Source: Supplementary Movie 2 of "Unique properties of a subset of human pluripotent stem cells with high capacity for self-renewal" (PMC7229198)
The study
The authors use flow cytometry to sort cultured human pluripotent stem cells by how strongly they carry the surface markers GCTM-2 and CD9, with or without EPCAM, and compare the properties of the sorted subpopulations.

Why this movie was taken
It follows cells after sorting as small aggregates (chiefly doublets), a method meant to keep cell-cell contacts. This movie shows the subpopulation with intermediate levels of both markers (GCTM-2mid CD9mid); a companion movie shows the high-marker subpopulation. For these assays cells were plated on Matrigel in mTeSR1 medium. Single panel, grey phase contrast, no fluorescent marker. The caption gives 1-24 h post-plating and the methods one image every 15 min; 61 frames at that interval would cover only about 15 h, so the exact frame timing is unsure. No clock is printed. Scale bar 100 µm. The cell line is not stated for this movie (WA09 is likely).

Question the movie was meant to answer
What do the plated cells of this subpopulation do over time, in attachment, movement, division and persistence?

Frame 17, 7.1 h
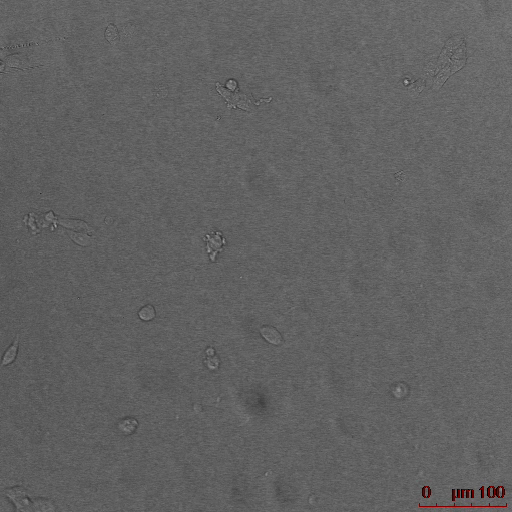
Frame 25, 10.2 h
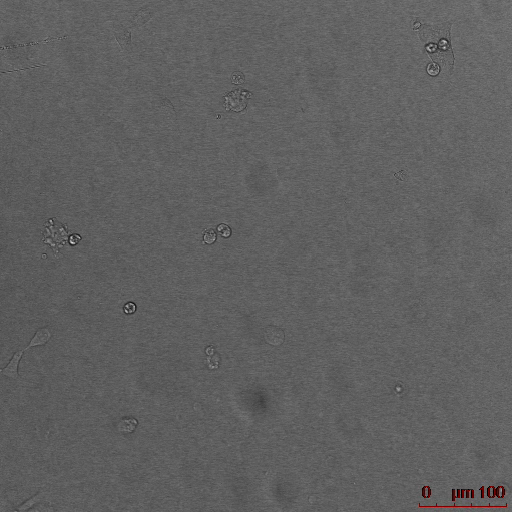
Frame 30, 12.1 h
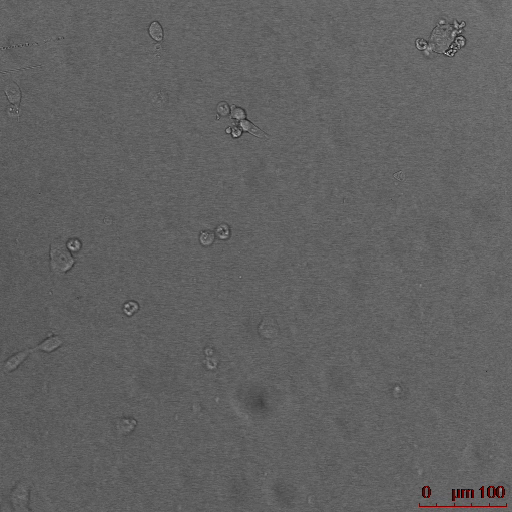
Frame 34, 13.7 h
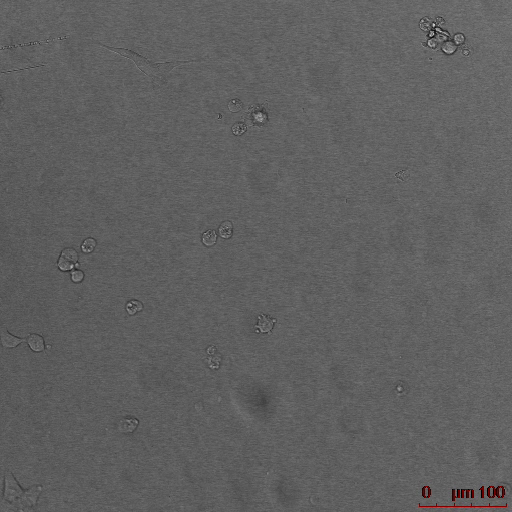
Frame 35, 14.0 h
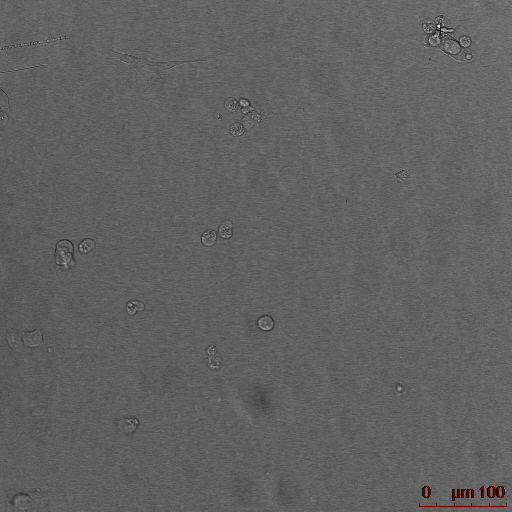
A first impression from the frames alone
The same bleb, smooth sphere, symmetric split, renewed lobing sequence occurs twice. Seen: the doublet-derived mass blebs at 7.1 h, is a smooth sphere at 7.5 h and two equal touching bodies at 7.9 h, then becomes bright and lobed by 8.7 h. The solitary cell blebs at 13.7 h, is a smooth sphere at 14.0-14.4 h and two equal bodies at 14.8 h, and its product is ragged and blebbing by 15.6 h. Inference: the repeated order and pace make the 7.9 h split more likely to be a division. They also suggest that a strongly blebbing cell can enter mitosis within one or two frames, with the exit from mitosis returning the cell to the contractile state. Established: mitotic rounding and cytokinesis use the Rho/ROCK-myosin machinery that drives blebbing. If real, division in these sparse cells would be a point of risk, and blebbing just before rounding would not be a death sign. Only two examples exist, and the first may be two cells separating.

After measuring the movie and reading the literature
One stem cell bubbled, then probably divided
Two bubbling stem-cell bodies smoothed into a sphere and then appeared as two, but only one of the two looks clearly like a dividing cell, and in 10 of 16 listed episodes across two movies bubbling simply stopped without any split.

Nuclear and death labels are missing, so division, cell number and death are inferred from shape alone.

Human pluripotent stem cells plated sparsely after sorting often bleb: the surface throws out and retracts small bubbles. The first reader saw blebbing, a smooth sphere, two bodies and renewed lobing in two places, and proposed that blebbing cells can enter mitosis within a frame or two and fall back into a contractile state on leaving it.

The shapes are there in both places. In the lower cell, blebbing at frame 34 gives way to a bright sphere at 35-36 and two bodies at 37-38. It was single in every frame viewed from 1 to 36, so a division is likely. The two bodies sum to 12-19% more than the sphere and are unequal, which is a mild warning. One blebbing outline returns, then two bodies from about 49, small and round by 54-61. Their death is untested.

The other case is weaker. Two separate cells touch, become one blebbing mass at frame 10, a sphere at 18 and two bodies from 19. Two go in and two come out, and the sphere is 1.4-1.5 times the volume of the other, as two cells rounded together might give. But its products are more equal than in the clear division, and extra lobes appear at 20-22. A division of one partner is not excluded. The repetition therefore cannot prove a division.

The link with mitosis does not survive a base-rate check. Of 16 listed episodes in which blebbing gave way to a smooth or spread outline, two led to two bodies, ten did not and four are ambiguous because extra bodies appeared soon after. The single cell itself blebbed three times and split after one. These eye counts come mostly from multicellular masses. They show that blebbing is not specific to coming division, not that it never rises beforehand. In the companion movie a blebbing cell or pair at 40-42 spreads again and is still spread and moving at 61, so blebbing by itself is not a death sign.

The source paper says that both populations divide and that the mid population often goes extinct. It names no ROCK inhibitor for the plated cells. Death after division, dynamic as against apoptotic blebbing and mitotic actomyosin-linked death are all in print. What is left is one cell that blebbed and then probably divided.

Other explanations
1. Case A is also a division of one doublet cell, the other being hidden, dead or engulfed (about 35%). For: products near equal, smooth sphere, product-to-sphere ratio like B's, extra lobes at 20-22 that could be a third body. Against: only two bodies persist.
2. Case A is cell fusion and then division (under 5%). For: one outline at 11-18. Against: overlap explains it.
3. Case B did not complete cytokinesis (about 20%, as the form of the division). For: mostly one outline at 39-48. Against: two bodies at 49-61, with separate protrusions at 50-51.
4. Case B is fragmentation in death, not division (about 12%). For: unequal products, small round end state. Against: two-body stage, then spreading with a long tail at 41.
5. Blebbing truly rises just before mitosis (about 10%). For: both two-body events followed it, and 4 ambiguous episodes could add to them. Against: 10 of 16 episodes end without a split.
6. Focus or display artefact (under 3%). Against: static debris texture stays flat while cell B's changes.

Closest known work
Nearest: PMC4110749 (Barbaric 2014, opened): hESC time-lapse; 62% of first divisions in normal cells lose both daughters; first division at a median of 8 h; ROCK inhibition relieves bottlenecks. Same: division as a point of risk. Differs: no match for bleb.
PMC6414319 (opened): separates dynamic from apoptotic blebbing in freshly plated hESC on Matrigel and notes that dynamic blebbing is normal at cytokinesis. Same: blebbing is not of itself a death sign. Differs: no blebbing before mitotic rounding in the passages read.
PMC5511046 (opened): its discussion says mitotic actomyosin activation sometimes stimulated cell death, mirroring the dissociation phenotype, citing Barbaric 2014. This is close to the first reader's idea.
PMC4585647 (opened): neighbours favour hPSC survival and mitosis; no match for bleb.
PMC6411485 (not opened, abstract): prometaphase arrest rapidly kills undifferentiated hPSC.
Left as new: only the order of events in one cell, blebbing, then rounding and probable division.

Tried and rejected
A first sizing used a wrong centre for A and gave 28.9 um; replaced by checks. Threshold areas include the halo. Fits to A products at frame 26 lock onto inner granules (10.9 um) and at frame 34 are poor (1.2 px residual). High-frequency texture cannot separate blebs from bright rounding, so it served only as a focus control. Movie 1 frames 27-28 were considered as a clean division control, but a doublet enters. An earlier count of about ten non-splitting episodes mixed clean and ambiguous ones and is now separated as 10 and 4.

